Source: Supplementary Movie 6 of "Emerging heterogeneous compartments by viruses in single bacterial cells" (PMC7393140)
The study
The authors use live-cell fluorescence microscopy and FISH to ask where phage DNA, transcripts, host factors and new particles are located inside infected bacteria.

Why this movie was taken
To view phage and host DNA together in one infected cell. Strain LZ1643 carries a lacO array at the chromosomal attB locus, bound by LacI-EYFP (yellow, attB). Phage λLZ1629 carries a tetO array bound by TetR-mCherry from a host plasmid (red, labelled Replicated DNA; unbound TetR gives diffuse background) and a D-mTurquoise2 fusion, a capsid-protein reporter of the lytic pathway (blue, Capsid). Phages were pre-adsorbed on ice, then kept 5 min at 35 °C; cells were imaged on an agarose pad at 30 °C. Four panels show the same field over phase contrast: Merge, attB, Replicated DNA, Capsid. Images were taken every 5 min; the printed clock runs 0 to 105 min. The file has more frames than time points, so some are probably playback transitions. Scale bar length is not stated for the movie (2 µm in the paper's figures).

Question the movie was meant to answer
How are the bacterial attB locus and phage DNA positioned relative to each other over the course of infection?

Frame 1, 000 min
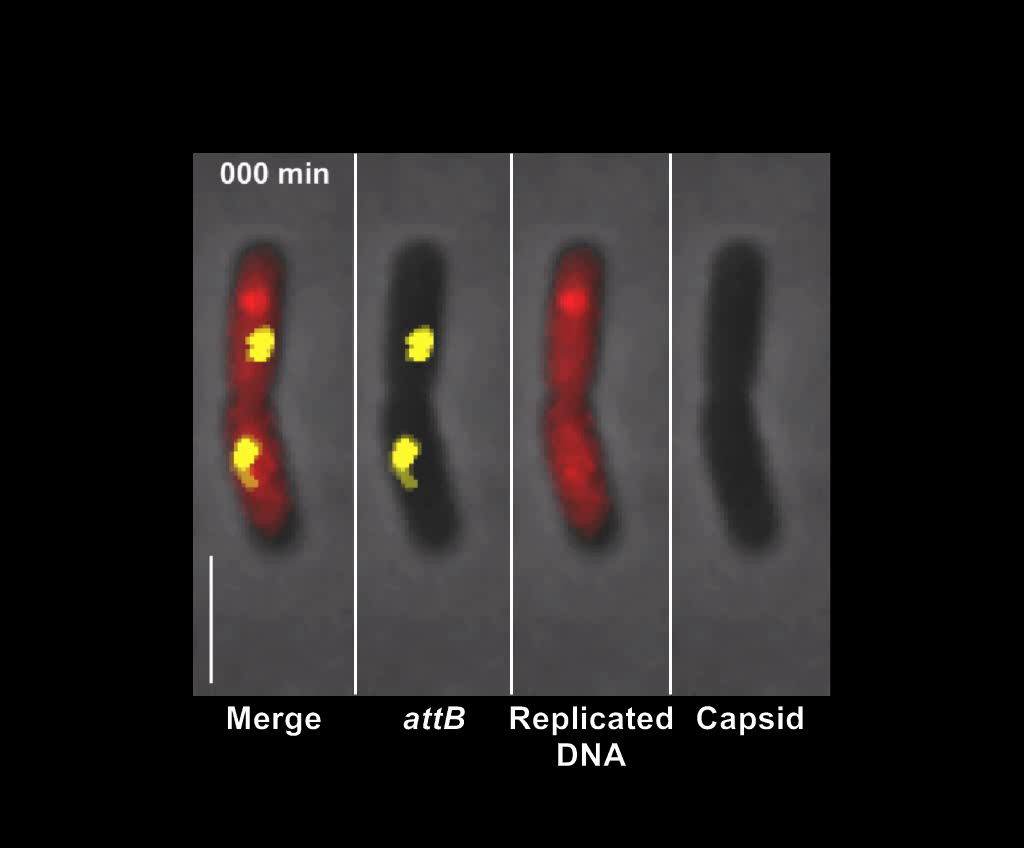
Phage lambda has entered an E. coli cell and must now follow one of two programmes. After injection, its linear DNA circularizes, is transcribed and replicates. In the lytic path, Q then switches on late genes, including the one for capsid protein D, and new particles assemble until the cell lyses. In the lysogenic path, CII promotes repressor and integrase synthesis, and integrase recombines the phage attP site with the host's attB. Because integration needs the two DNAs to meet, the movie asks whether they move toward each other, stay confined or meet by chance.

The host is close to dividing: its midcell is constricted, and each half carries an attB focus, so this locus has been copied and segregated. The fainter tail on one focus may be a further sister copy or locus movement. TetR-mCherry already forms a bright focus near one pole, which most likely marks phage DNA that entered during the warm step. It lies close to that half's attB but does not overlap it. A weaker spot in the other half could be a second phage genome or uneven unbound TetR. Capsid signal is undetectable, as expected before late expression, so the outcome is still open.

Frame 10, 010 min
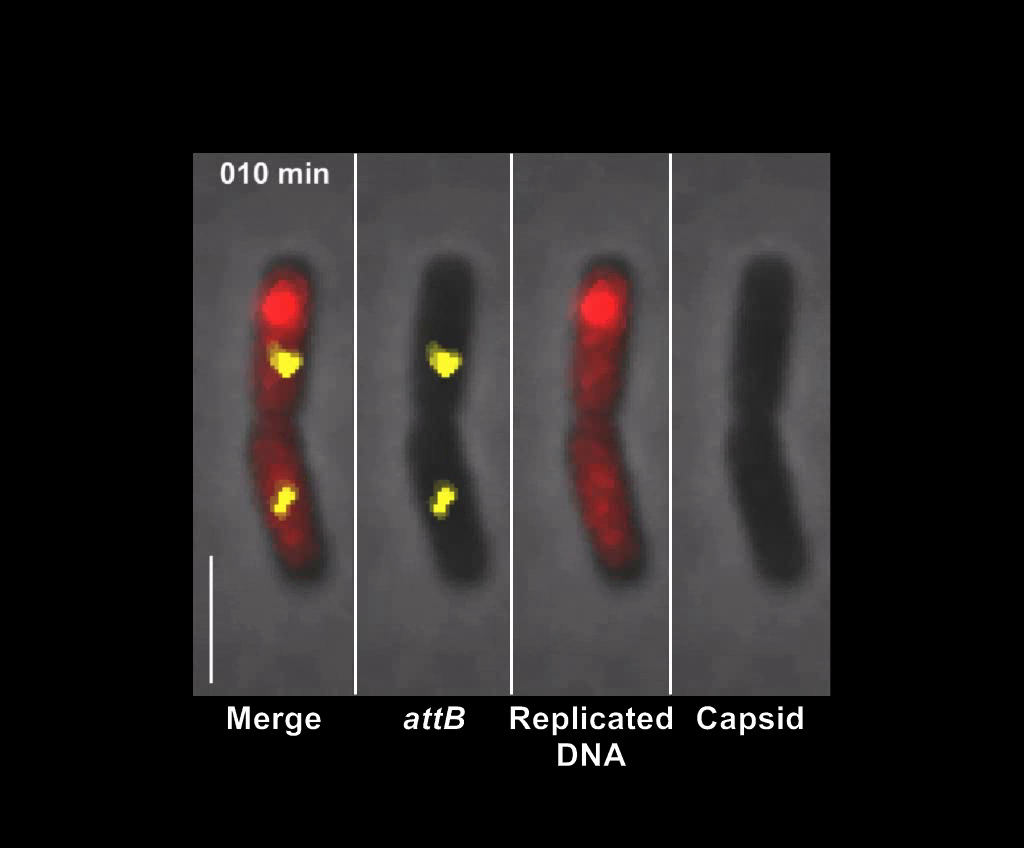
Phage DNA is now probably being copied in the polar half of the host, and the copies stay together. The TetR-mCherry focus brightens and widens step by step at 5 and 10 min while remaining near the same pole. More tetO arrays would recruit more TetR, and the fading diffuse signal elsewhere fits free TetR being drawn into the focus, though bleaching could contribute. In known lambda infections, early copying is theta replication by phage O and P with host replication proteins. The copies probably stay clustered because large DNA diffuses slowly in the crowded cytoplasm and replication machinery gathers around it.

Each attB locus shifts only locally within its own half. The nearer one remains beside the phage focus without clear overlap, so there is no sign of directed approach. The earlier tail is gone at 5 min, but by 10 min the nearer focus has a faint poleward extension and the other is two-lobed. Barely separated sister copies and movement of a single locus during exposure therefore both remain possible. The weak spot in the other half has not grown, making a second replicating phage less likely. Capsid remains undetectable.

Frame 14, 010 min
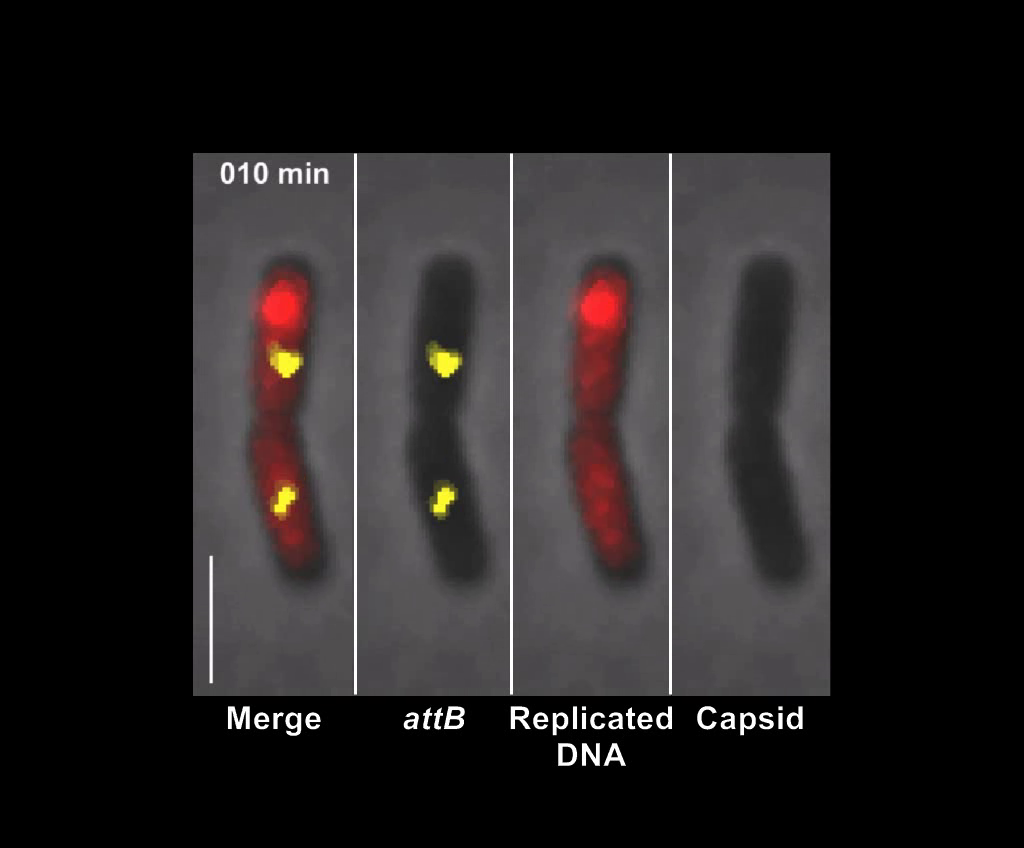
The infected cell is still at the 10 min time point, and neither the phage nor the host DNA has visibly changed. The clock has not advanced, so this is the same biological moment held in playback. It cannot be taken as evidence that the phage DNA is immobile or that its replication has paused.

The faint poleward extension on the nearer attB and the two lobes of the farther one are unchanged for the same reason, so their persistence is no evidence for stable sister copies. The TetR-marked phage DNA still lies poleward of the nearer attB, and capsid reporter is still undetectable, so the infection's outcome remains open.

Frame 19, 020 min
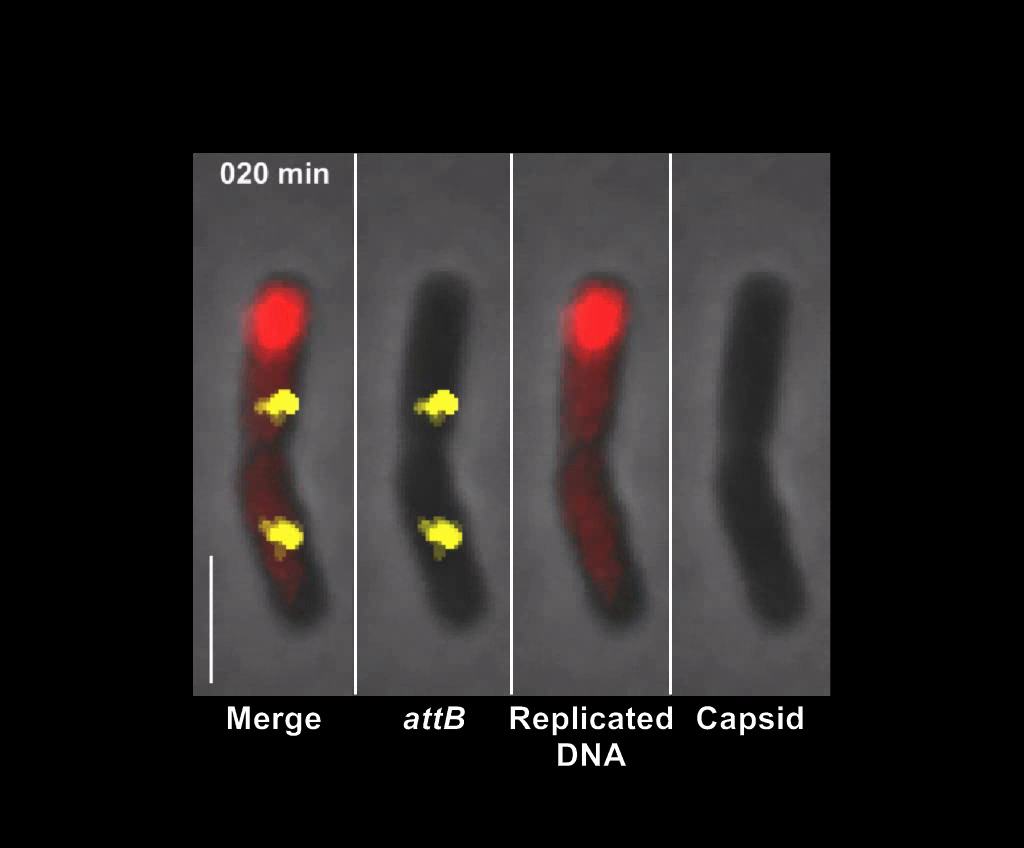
The phage DNA pool is now expanding faster, and the nearby host attB has moved away from it rather than toward it. The TetR-mCherry focus changes modestly by 15 min, then enlarges clearly by 20 min, filling much of the cell's width near the pole. This fits continued replication, with the copies staying clustered. Diffuse TetR fades in both halves, and the weak spot in the other half is gone, which argues against a second replicating genome there. If free TetR is being drawn into the focus, the halves still share cytoplasm through the constriction, though bleaching could also dim it.

Mostly after 15 min, attB in the infected half shifts toward midcell, farther than cell elongation alone explains. The growing phage compartment may be displacing the nucleoid, or the locus may simply be wandering. Both attB foci now have tails pointing the same way. Separate loci moving independently, or separating sisters, would be unlikely to match like this, so a shift of the whole cell between exposures or an optical offset is more likely. Capsid reporter remains undetectable.

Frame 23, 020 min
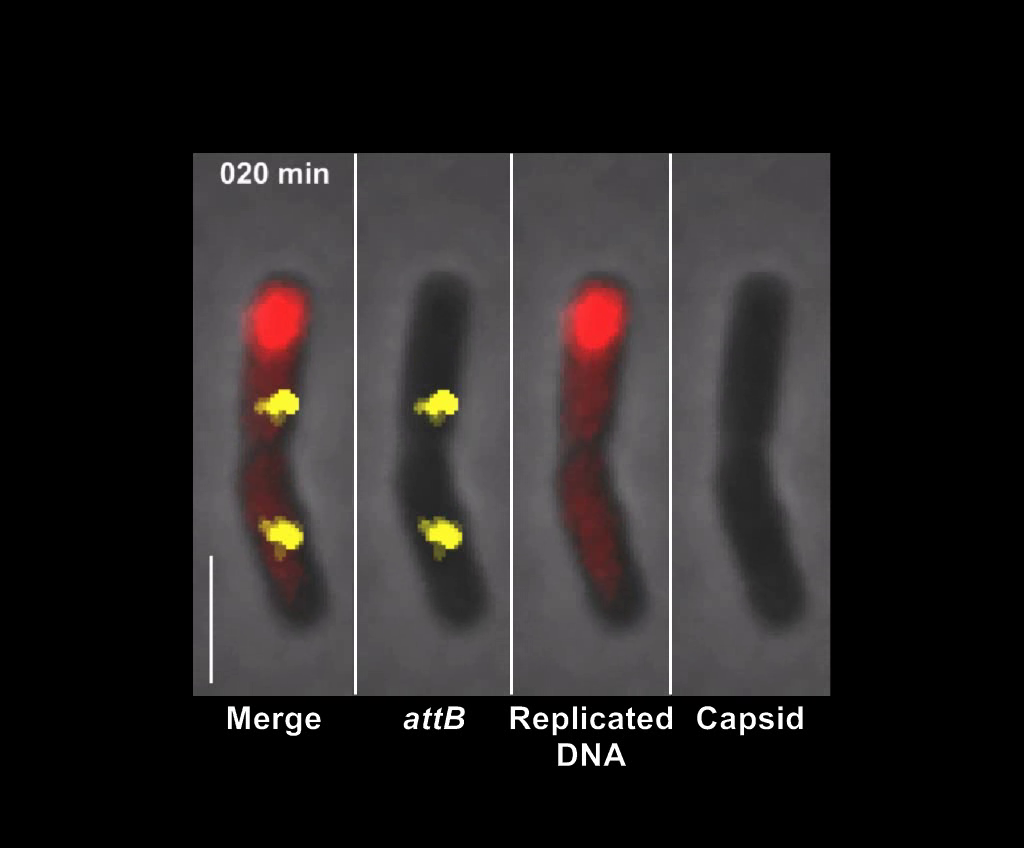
The infected cell is still at 20 min, and neither the phage DNA nor either attB locus has changed. This is the same biological moment held in playback, so it says nothing about whether replication or locus movement has paused.

The remaining diffuse TetR-mCherry is similarly dim in both halves but drops at the constriction. Free TetR could still be exchanging through a narrow opening, but bleaching of two closed compartments could look similar, so whether the septum has closed is unknown. The constriction is no deeper than at the start, which gives no sign that division is being completed. Capsid reporter is still undetectable.

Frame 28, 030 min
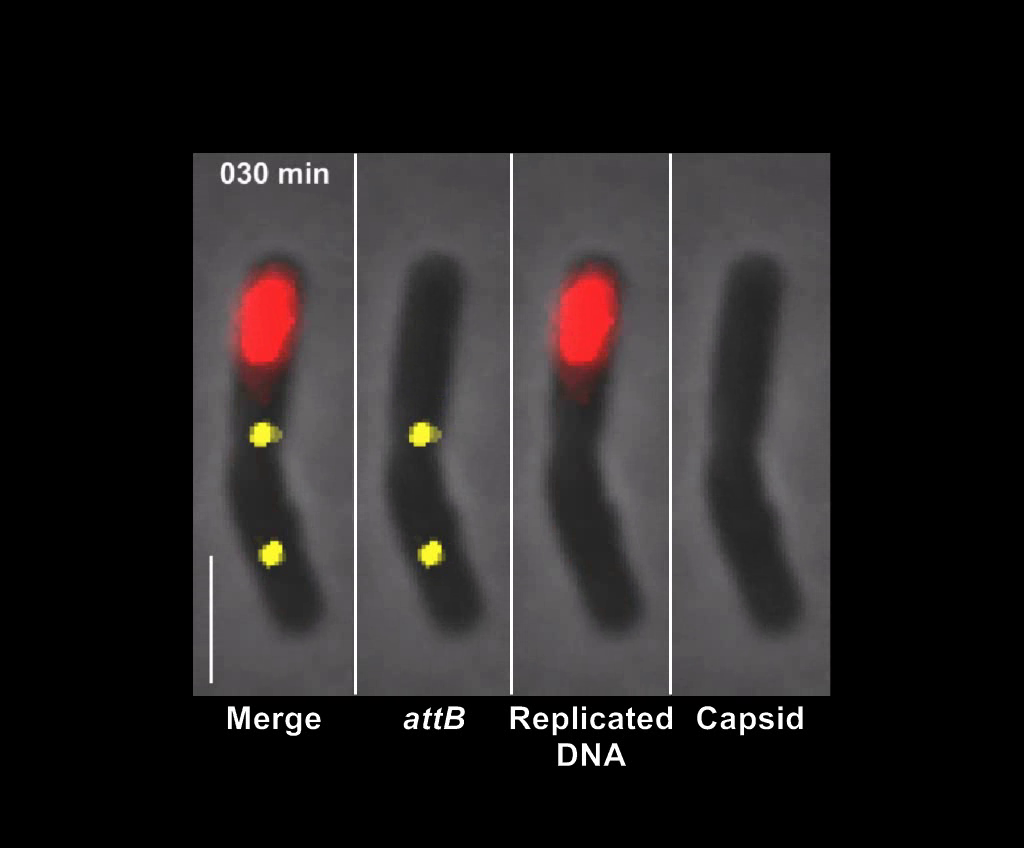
The phage DNA pool keeps enlarging, now mainly along the cell's length, since it already spans most of the width. By 30 min the TetR-mCherry mass reaches farther toward midcell, with a faint tapering edge. This fits continued replication with the copies still clustered in one territory.

Diffuse TetR fades by 25 min and is almost undetectable in both halves by 30 min. A non-lytic cell of the same strain in a companion movie still shows obvious diffuse TetR after the same time, so bleaching and growth explain only part of the loss. Capture by new tetO copies is probably the main cause. If free TetR is now exhausted, further replication may no longer add brightness in proportion.

The infected half's attB keeps moving away from the phage pole, modestly by 25 min and then almost to the constriction by 30 min. The other attB also shifts toward its own pole by 25 min, then holds. The cell elongates too modestly to explain the nearer locus's move, so displacement of the nucleoid by the phage DNA gains support, though wandering remains possible. A gap still separates the two DNAs, with no sign of approach. The host still grows, but its constriction has not visibly deepened, and capsid reporter remains undetectable.

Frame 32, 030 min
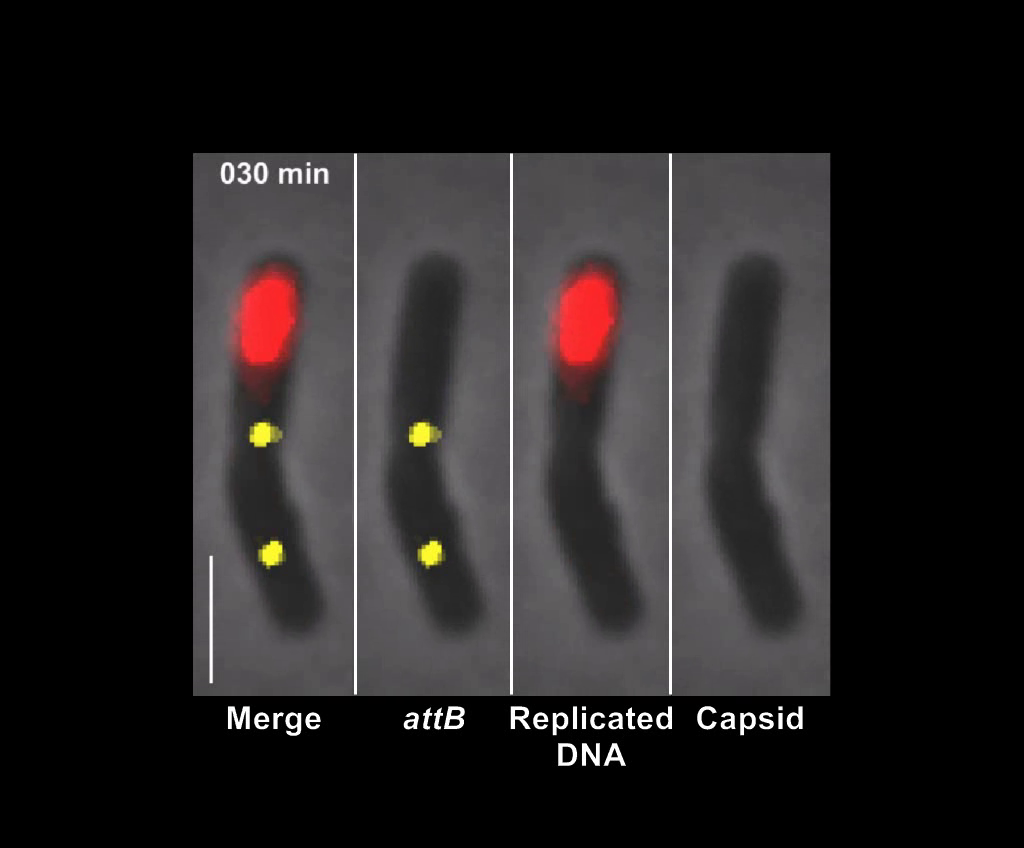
The infected cell is still at 30 min, and neither the phage DNA nor either attB locus has changed. This is the same time point held in playback, so it says nothing about whether replication or locus movement has paused.

One earlier reading needs narrowing: here only the attB beside the constriction has a distinct sideways lobe, with no clear match on the other locus. A whole-cell shift or optical offset therefore explains this lobe less well than it did the 20 min tails. Local movement of that locus or a barely separated sister copy is possible again.

The lack of visible deepening in the constriction by 30 min may also have a phage cause. In other work, lambda's early protein Kil blocks assembly of the division protein FtsZ, but nothing here tests that, and slow division at 30 °C could look the same. Capsid reporter remains undetectable, so late lytic expression is not yet evident.

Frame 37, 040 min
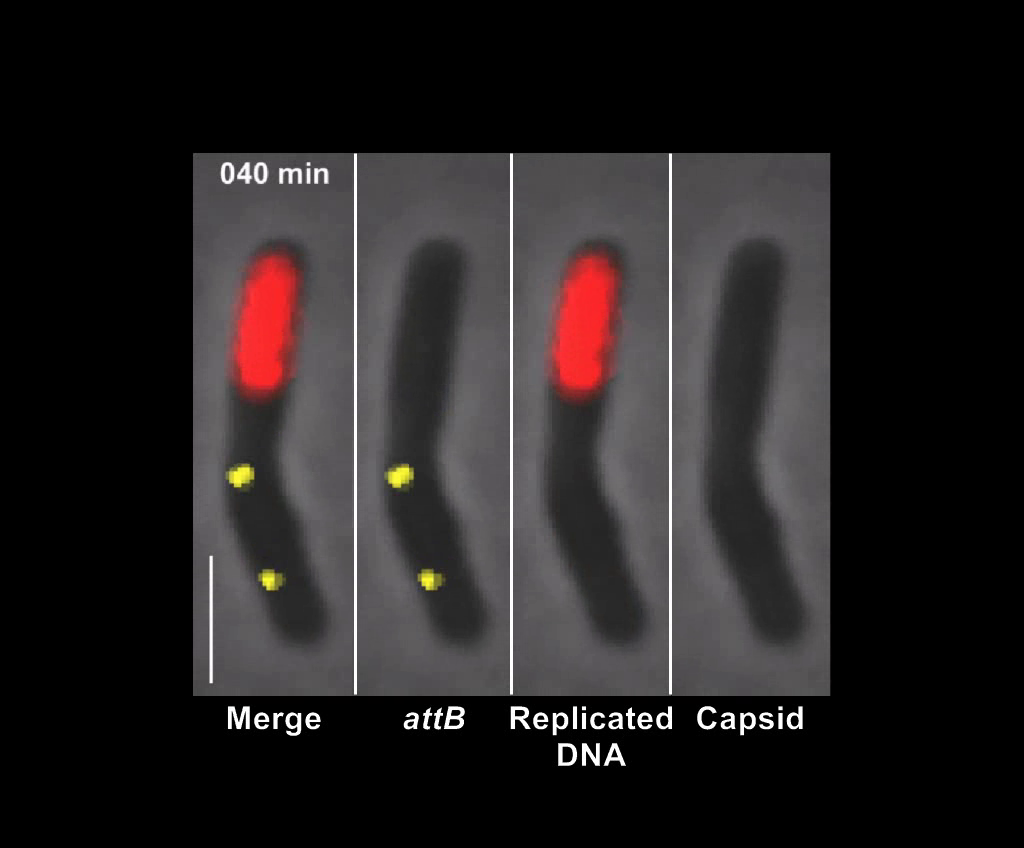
The host attB locus that began in the phage-occupied half has now left it, consistent with the growing phage DNA territory displacing host DNA. By 35 min it has crossed the midcell narrowing, and by 40 min it lies clearly in the other half. The second attB, which was always there, shifts toward its own pole, mainly by 35 min, and the two loci draw closer together even as the host lengthens, so elongation alone cannot explain their movement.

The TetR-marked pool extends further along the cell, still as one cluster. Yet the gap to the nearer attB widens to about 15% of the cell's length, so any push probably acts through intervening nucleoid or crowded cytoplasm. Drift of the chromosome remains possible, but approach to attB looks less likely.

This crossing settles the earlier uncertainty about the septum: DNA passed the narrowing, so the halves were still connected. The nearer attB's lobe is gone by 35 min, weakening the sister-copy reading. Capsid reporter remains undetectable.

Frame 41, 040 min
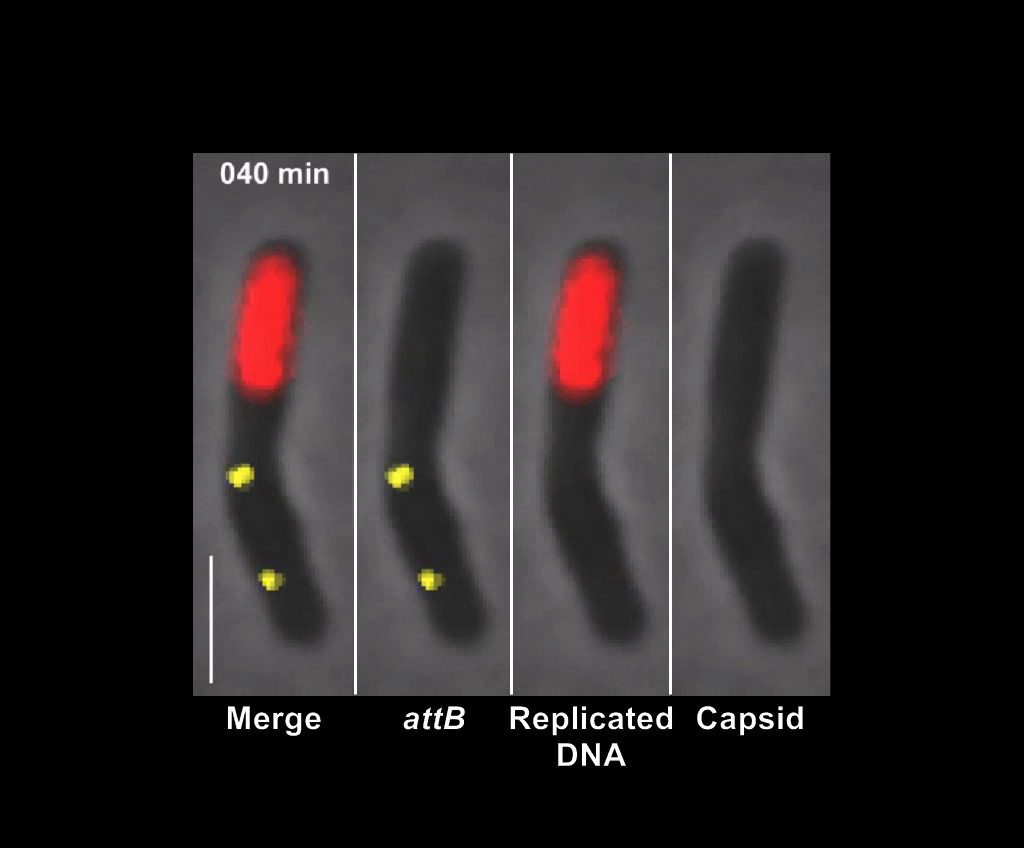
The infected cell is still at 40 min, and neither the phage DNA nor either attB locus has changed. This is the same time point held in playback, so it gives no evidence that replication or locus movement has paused.

Because attB reports only one chromosomal locus, the phage-bearing half has lost its attB focus but not necessarily its nucleoid. The nearer attB lies only just past the midcell narrowing, close to the cell edge, and unlabelled chromosome could still fill the gap up to the TetR-marked phage DNA or even mix with it. Displacement of the whole nucleoid is therefore a guess.

The narrowing is now shallow and sits at a bend, with no visible septum, which fits the halves still being connected. Capsid reporter remains undetectable, so late lytic expression is not yet evident.

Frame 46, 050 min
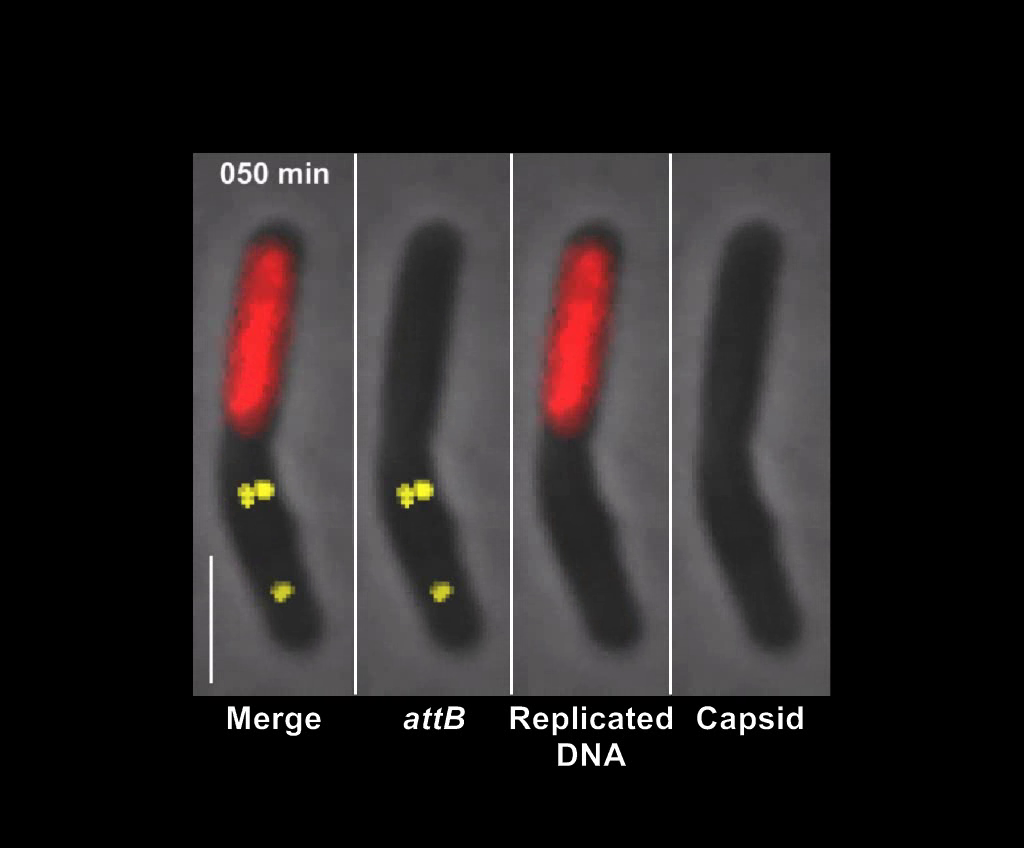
The phage DNA territory is still growing toward midcell and closing on the nearer host locus. The TetR-marked pool lengthens by roughly a third between 40 and 50 min, far more than the cell does, but dims toward its pole. This fits the earlier idea that TetR has become limiting, with a fixed supply spread over more tetO copies; bleaching could add to it. The dimming therefore need not mean phage DNA is being lost.

Both attB loci shift farther from the phage by 45 min, then largely hold position along the cell. The phage front advances faster, so the gap to the nearer locus narrows by about a third without that locus approaching. Continued displacement remains plausible.

The nearer attB is broad at 45 min and resolves into two adjacent foci by 50 min. These could be sister copies, which would mean the host chromosome is still replicating, or one locus that moved during exposure; a single time point cannot decide. Capsid reporter remains undetectable.

